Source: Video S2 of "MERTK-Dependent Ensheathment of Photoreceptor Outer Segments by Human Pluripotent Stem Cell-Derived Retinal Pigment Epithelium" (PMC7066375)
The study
The authors grow RPE from human pluripotent stem cells, with or without mutations in the receptor gene MERTK, add isolated porcine photoreceptor outer segments (POS), and study how the cells interact with them.

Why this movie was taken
To follow whole, unfragmented POS on living RPE in 96-well plates, using an inverted confocal microscope from the basal side. The video title and main text say these are wild-type H9 hESC-RPE; the figure legend instead assigns this number to MERTK-mutant EX2-RPE, so genotype is not fully certain. Cells were primed with 30% serum; imaging began 25 min after POS addition, without washing. Green: AF488-labelled POS. Red: LysoTracker (lysosomes) or SiR-actin (actin); which is shown, or whether both appear in turn, is unsure. Blue is not defined in the available text. Views are 3D renderings, seen obliquely or from the side. The printed clock reads 0 min in the first frame and 210 min in the last. No scale bar is visible in these frames.

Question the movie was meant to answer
What happens over time to the size and position of the POS, and to their relation to the red label?

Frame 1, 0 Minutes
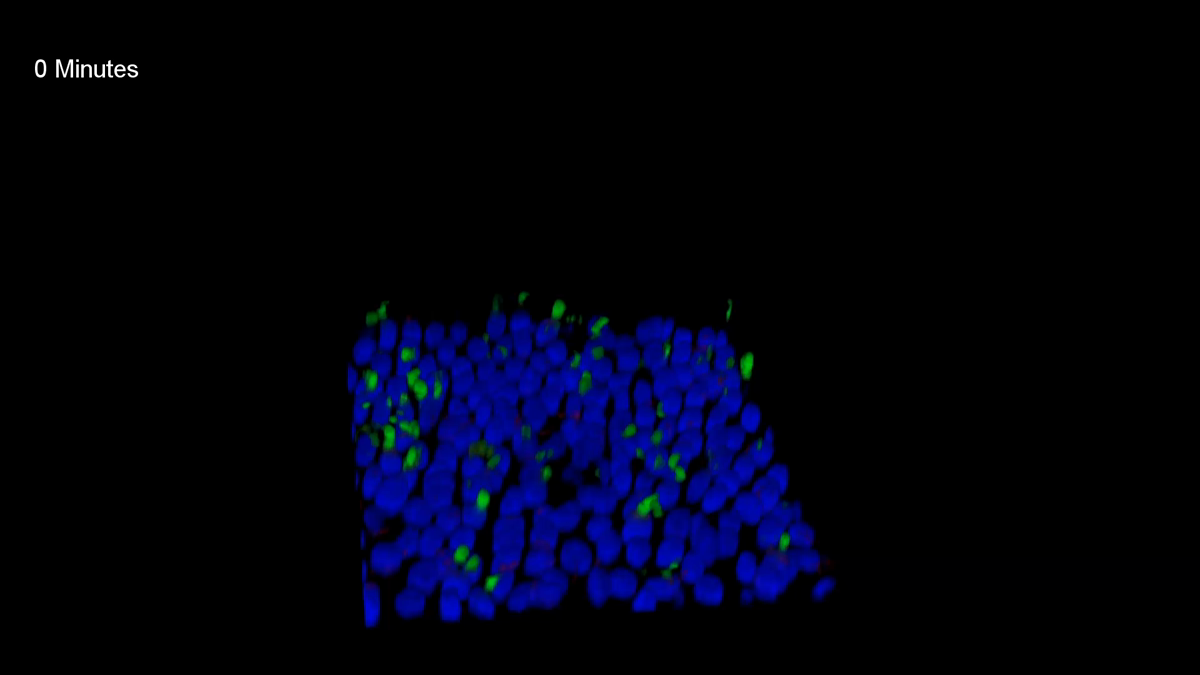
The retinal pigment epithelium (RPE) is a one-cell-thick sheet that, in the eye, clears the outer-segment tips shed by photoreceptors every day. From other work, its apical surface binds this debris largely through αvβ5 integrin and MERTK drives engulfment, using serum-borne bridging ligands such as Gas6 and protein S. Actin shapes the membrane around the cargo, and lysosomes then digest it. Here, serum-primed human RPE has been offered whole AF488-labelled outer segments (POS), to test whether it reshapes, engulfs or breaks them down. The genotype is uncertain, so I cannot assume working MERTK.

The cells form a crowded sheet of closely packed, rounded bodies, probably nuclei, with a few gaps. Twenty-five minutes after addition, POS have already settled patchily over it, singly or in small clusters. Many are still chunky, up to a good fraction of a nucleus in size, alongside smaller pieces. Several project above the nuclear layer at the far edge, as expected of cargo on the apical surface, but this oblique view cannot separate bound from internalized POS, and unwashed ones may simply be resting there. The lysosomal or actin label is faint and scattered, and most POS lack obvious overlap with it, so uptake is probably at an early stage.

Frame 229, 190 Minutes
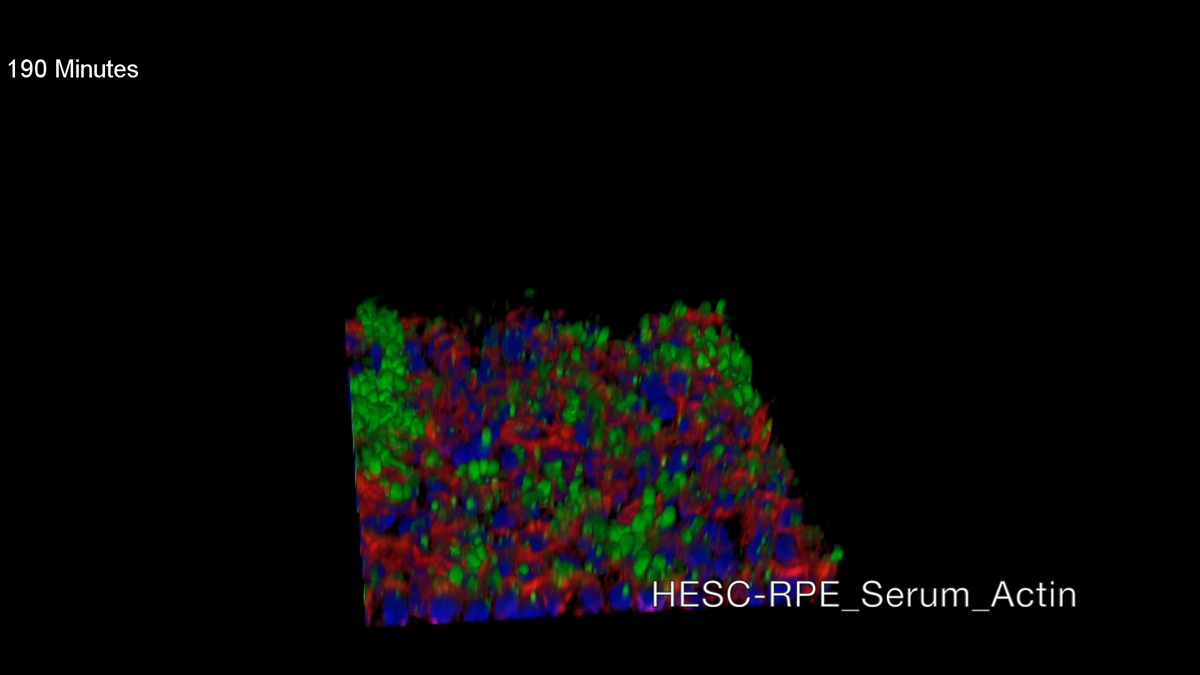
The RPE is gathering outer segments faster than it visibly clears them. POS grow from scattered pieces into crowded patches, mostly over the first 95 minutes, and the densest build up where POS had already settled along two margins. Unwashed POS probably keep sinking onto the sheet and sticking to it or to each other. Many remain chunky, rounded bodies at 190 minutes, with no clear shift toward small fragments, so net breakdown is not evident, though new arrivals could mask it.

The on-screen caption names hESC-RPE and actin, which settles my earlier uncertainty about the label and favours the wild-type reading. Actin is sparse at 30 minutes, then spreads as strands and curved bands between and beside the POS, increasingly hiding the nuclei. This could reflect cells building actin around cargo, but SiR-actin loads slowly, so a sheet-wide rise may be largely dye uptake. Overlap with POS stays limited to small spots, and this view does not show engulfment.

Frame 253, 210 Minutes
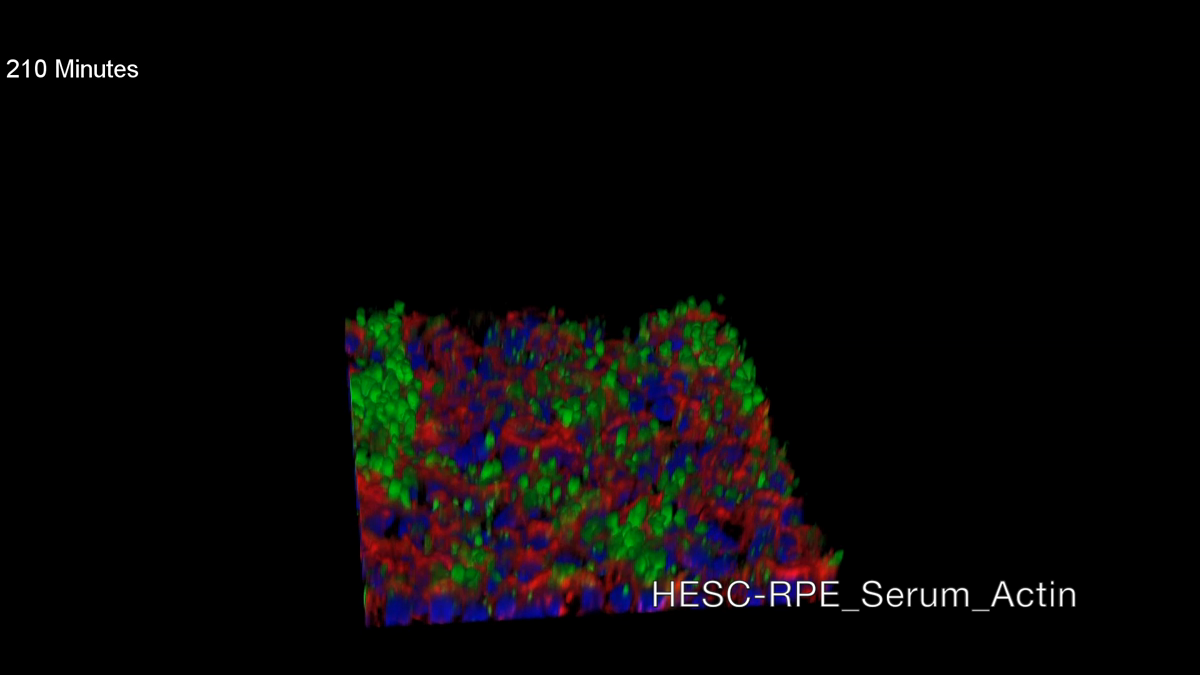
The RPE now holds its outer-segment load roughly steady: the dense patches persist without clearly growing, so delivery has probably slowed or is being offset by some loss or uptake. Nuclei and a prominent curved actin band keep their places, while many individual POS do not. A short row beside one nuclear cluster thins and rearranges within minutes, yet a POS lying against that same cluster stays put. Some cargo therefore seems firmly held and some mobile. Actin-driven movement of the apical membrane could shift it, but so could loose POS rolling or drifting in unwashed medium.

Actin looks slightly more continuous between the patches, and some foreground POS become less exposed beside it. That would fit membrane closing over cargo, but a rising dye signal could simply hide them. Most POS remain chunky, with no collective breakdown. AF488 is largely insensitive to acid, so persistent signal cannot exclude uptake into acidic phagosomes.

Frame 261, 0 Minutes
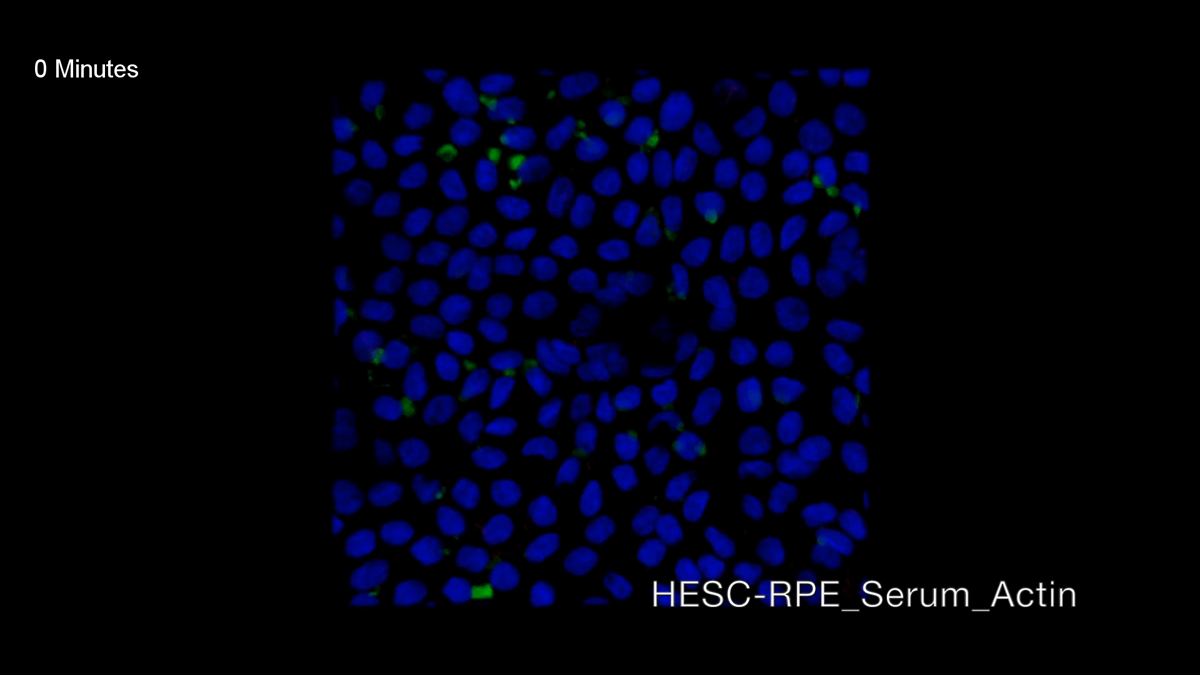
The clock has returned to 0 minutes, so the RPE has not shed its cargo or lost its actin; we are looking again at the start, 25 minutes after POS addition, now face-on and probably from the basal side.

The cells form a fairly even monolayer, and the smooth ovals are clearly nuclei. One central patch has dim, crowded nuclei around a void, probably where the sheet lifts out of plane or has lost cells. Sparse POS show mainly in the spaces beside nuclei, as small pieces and a few chunkier bodies. Some are partly veiled by a nucleus, as expected if they lie apically behind it. This view could therefore hide more cargo, and a POS beside a nucleus need not be inside the cell.

Actin label is almost absent, yet an RPE sheet should already have junctional and cortical actin. This strengthens the idea that much of its later rise was SiR-actin loading, not new assembly around POS.

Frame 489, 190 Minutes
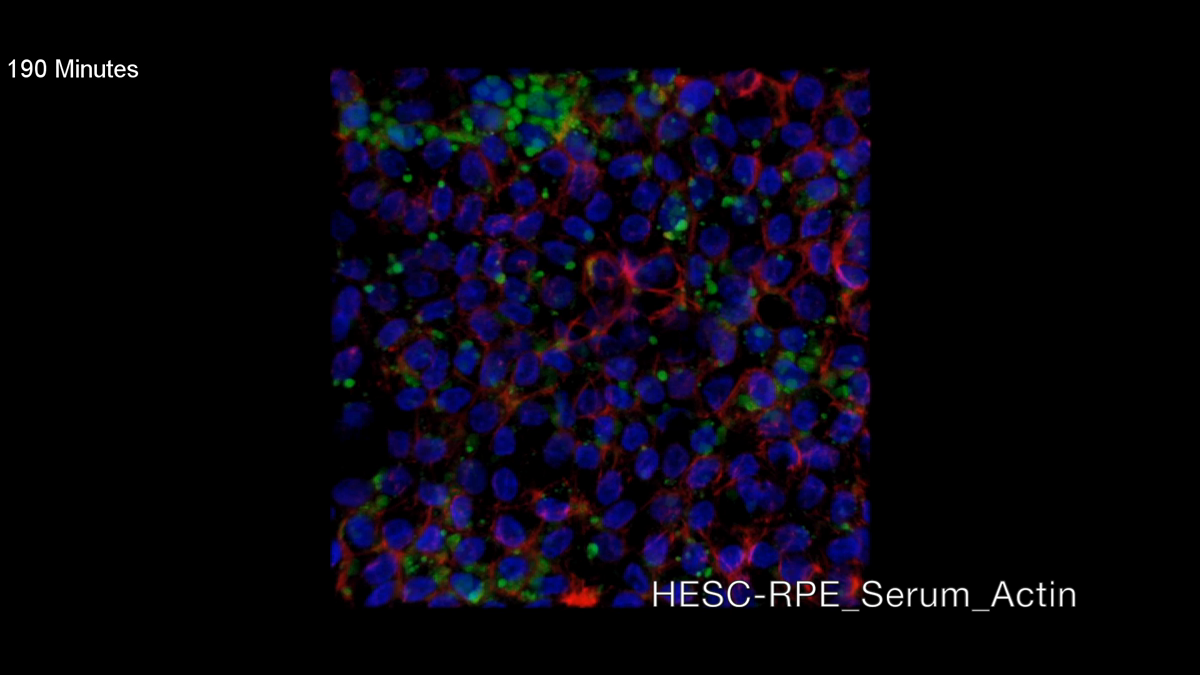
The RPE accumulates outer segments and, in at least one place, seems to be breaking one down. POS rise quickly to about 95 minutes, then the main patches largely persist. Beside one nucleus right of the central gap, a smooth, rounded POS at 70 minutes becomes lobed by 85 and a cluster of small granules by 100, all at the same spot. As actin emerges, one outline bounds both the granules and that nucleus, so the pieces are probably in or on a single cell. The cluster is smaller by 185, and at 190 a larger rounded body lies against it, more likely another POS than granules rejoining. Fine specks also become commoner around and over nuclei. This corrects my earlier view that there was no sign of fragmentation, although the densest patch stays chunky. Engulfment and processing could explain it, as could splitting at the surface.

Actin emerges mostly after 65 minutes as a network outlining cells, so SiR-actin is probably revealing existing cortex as it loads. Brighter bands converge around the central gap, perhaps tensioned cortex at a defect. Few POS are individually ringed by actin, so cups cannot be identified here.

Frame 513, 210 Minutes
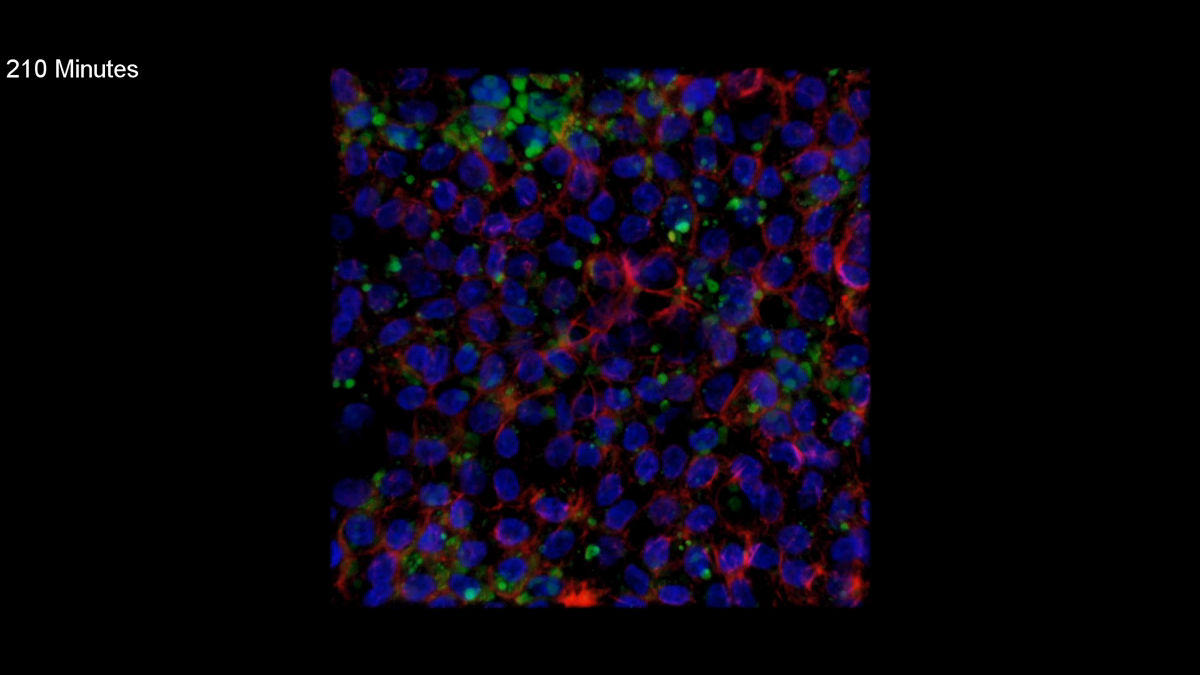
The RPE keeps most of its POS load while individual pieces go on changing shape and position. Beside the nucleus right of the central gap, the rounded body next to the granules is still distinct at 195 minutes, out of view at 200, faint at 205 and gone again by 210. The small granule cluster stays against its nucleus throughout, inside the same actin outline. The rounded POS is therefore probably loosely held or moving in depth, whereas the fragments look retained, as expected if they are inside the cell.

Next to the gap, another POS is rounded at 190 minutes, curved at 195 and rounded again from 200 to 210, with small pieces nearby from the start, which fits tilting or flexing better than cutting. The densest patch thins somewhat but remains chunky, so breakdown is not synchronous across the sheet. Actin outlines around cells and the gap largely persist, arguing against wholesale cortical remodelling. Retention of small pieces is plausible, but neither actin-driven cutting nor completed engulfment is shown.

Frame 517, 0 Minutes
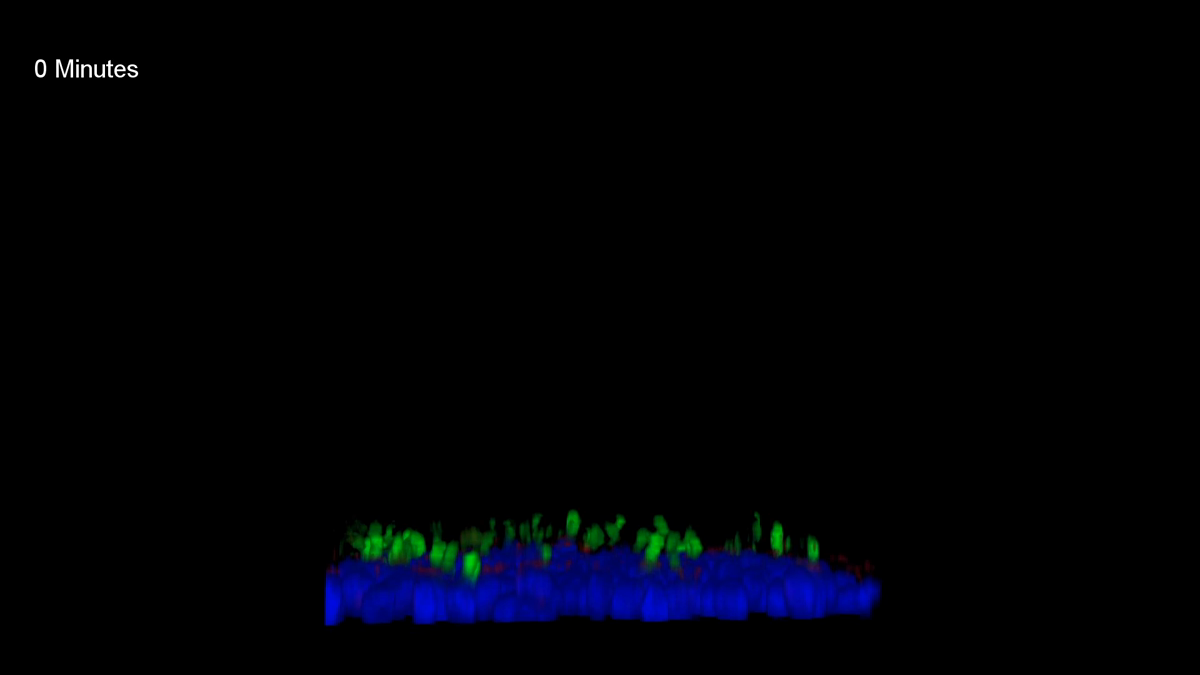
The clock has restarted, and this side view shows where the cargo sits at the outset: the RPE is carrying most of its outer segments on or just above its apical side, not deep inside the cells. POS stand singly or in small clumps over the nuclear layer, and a few clumps reach down to the level of the upper nuclei. Those could be early uptake, but could equally be POS resting in dips of the uneven sheet or in front of it in this projection. Their upright, elongated look is probably mostly axial blur, so height is a poor guide to true size.

Faint actin lies in patches along the top of the nuclei, near the bases of some POS, where an RPE apical cortex should be. This refines my earlier "almost absent": some apical actin is labelled from the start, though weakly. It does not rise around most POS, so cargo at this point looks bound or settled, with no clear phagocytic cups.

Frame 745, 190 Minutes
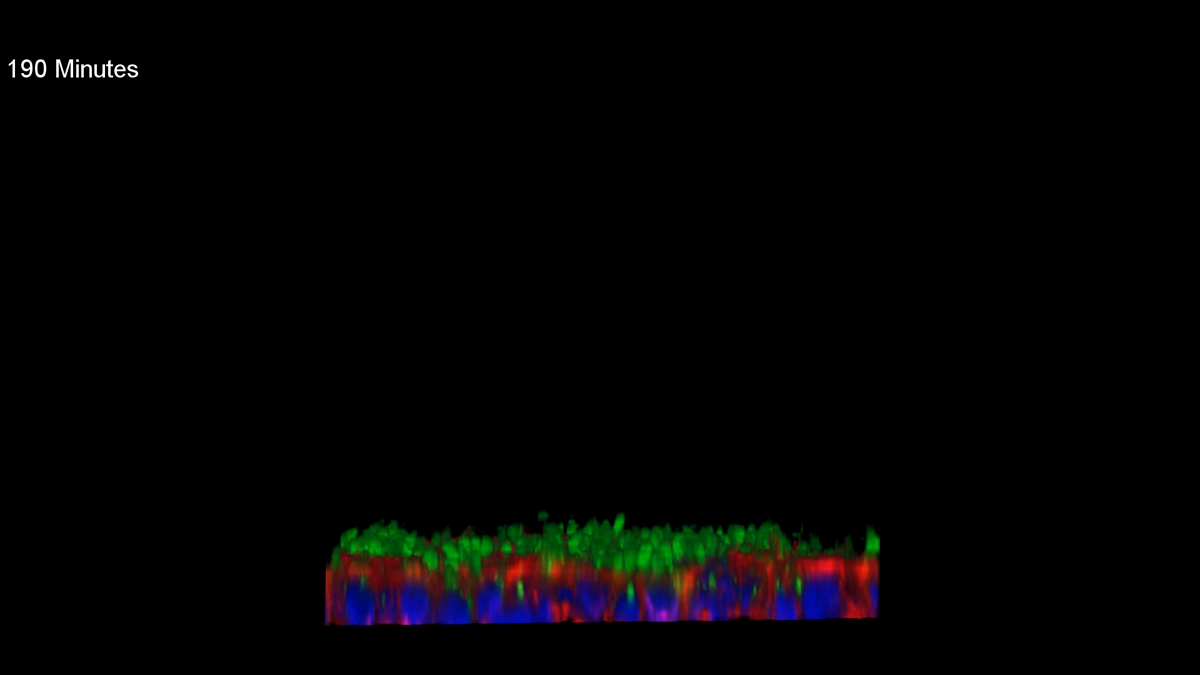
The RPE sorts its cargo by depth: most outer segments pile up above the apical actin, while a minority of small pieces appear down at nuclear level. POS thicken from scattered bodies to a nearly continuous layer by 60 to 95 minutes, then change little, so the accumulation seen from the other views is mainly apical. A few POS lie deep by 30 to 60 minutes, and by 155 to 190 several narrow ones sit below the actin band, beside nuclei. This is the best evidence so far for uptake, and their small size beneath a chunky layer suggests that fragments enter more readily than whole POS. Pieces slipping into gaps between cells, or projected from a dip, remain possible.

Actin strengthens first as an apical band, then as strands down between nuclei, probably lateral cortex. That order fits SiR-actin loading from the apical medium. Some actin also rises among the POS, perhaps apical processes, but no clear cups enclose them.

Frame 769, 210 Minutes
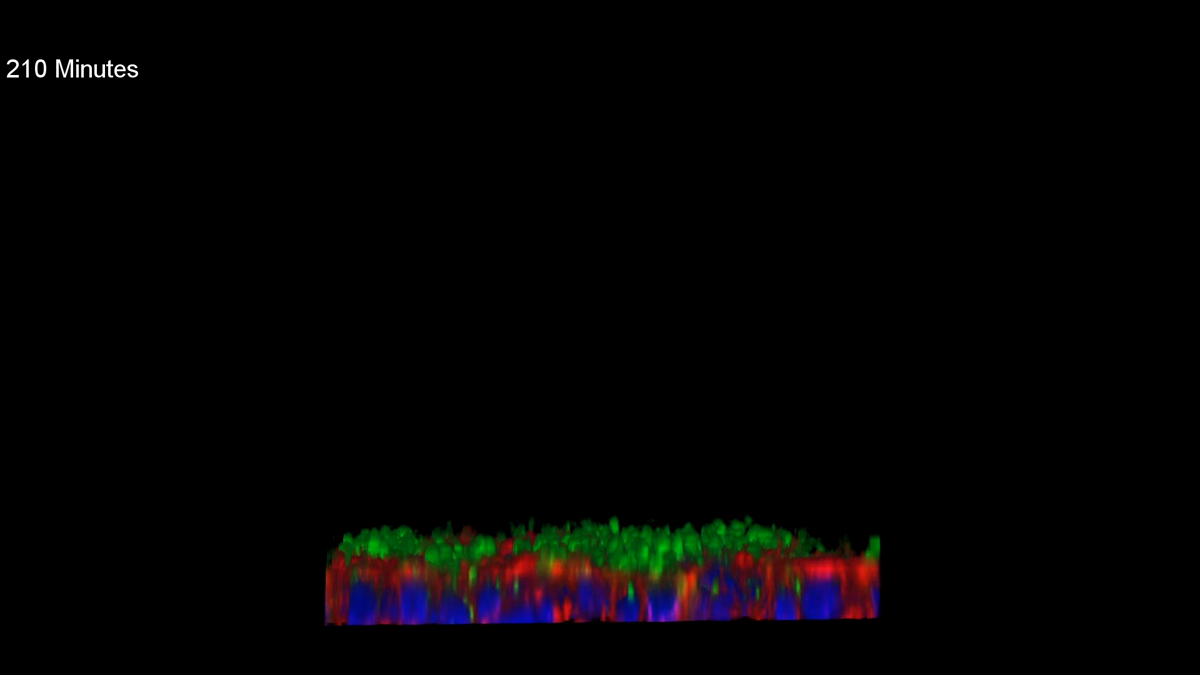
The RPE ends the movie with most of its outer segments still outside the cell bodies: the apical pile keeps about the same thickness over these 20 minutes and does not sink as a whole into the nuclear layer. Loose pieces along its upper edge and on its thin side come and go within minutes, so the outermost POS are probably weakly held. By contrast, several small deep POS beside nuclei keep their positions, which supports entrapment in cells or in tight clefts between them over passing projection overlap. A narrow piece low in the sheet becomes clear only from about 205 minutes, a possible late entry, though its descent was not seen.

The apical and lateral actin bands stay in place, while actin patches among the POS become somewhat more visible. Short actin spikes beside the pile vary from moment to moment and could be apical processes probing cargo, but labelled debris would look similar. Uptake therefore appears partial and slow, with no resolved cups or actin-driven splitting.

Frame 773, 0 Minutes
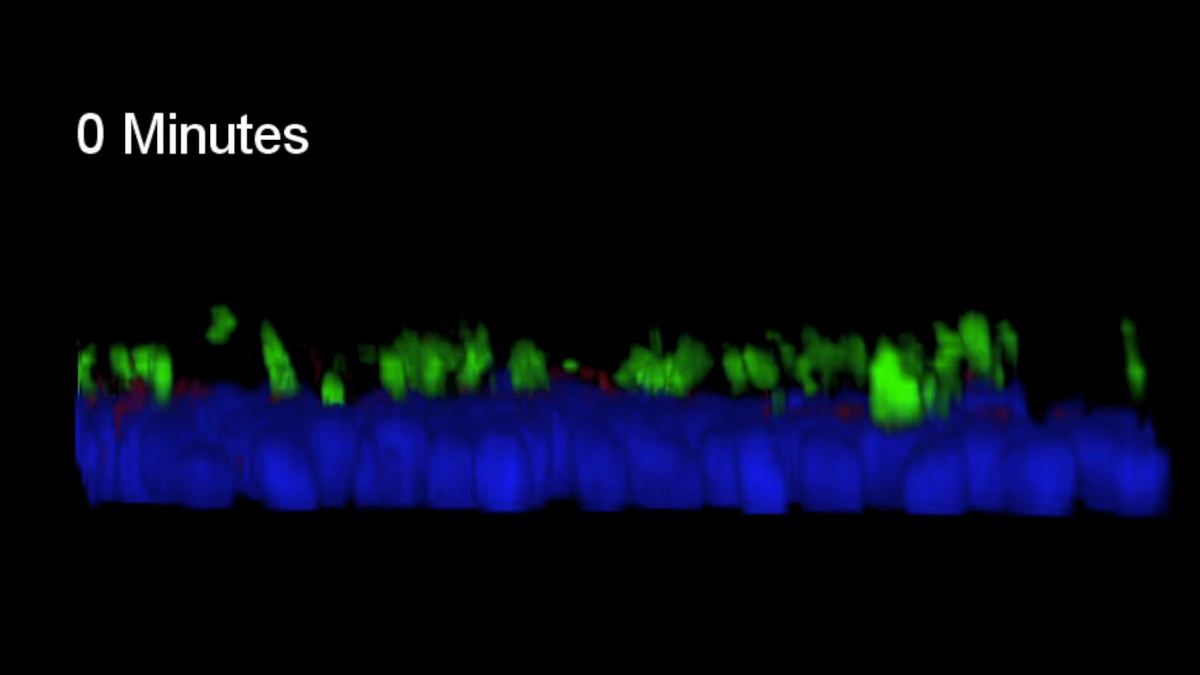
The clock has restarted again, so the RPE has not unloaded its cargo. This closer side view shows, probably in the same sheet, how shallow the starting contact is. Outer segments stand over the nuclei in separate clumps with bare apical stretches between them, and one piece hovers clear of the sheet, probably not yet bound. Most clumps end near the top of the nuclear layer. One large, bright clump reaches slightly into it, which could be a dip in the surface, early engulfment or overlap in projection.

The label, presumably still SiR-actin, marks only short apical patches, some between POS and few beneath them, so no cups are evident. No POS shows among the nuclei, but strong nuclear signal fills this layer and could hide small ones. That tempers my earlier case for uptake: later deep pieces may be partly unmasked if the nuclear signal weakens, rather than all newly internalized.

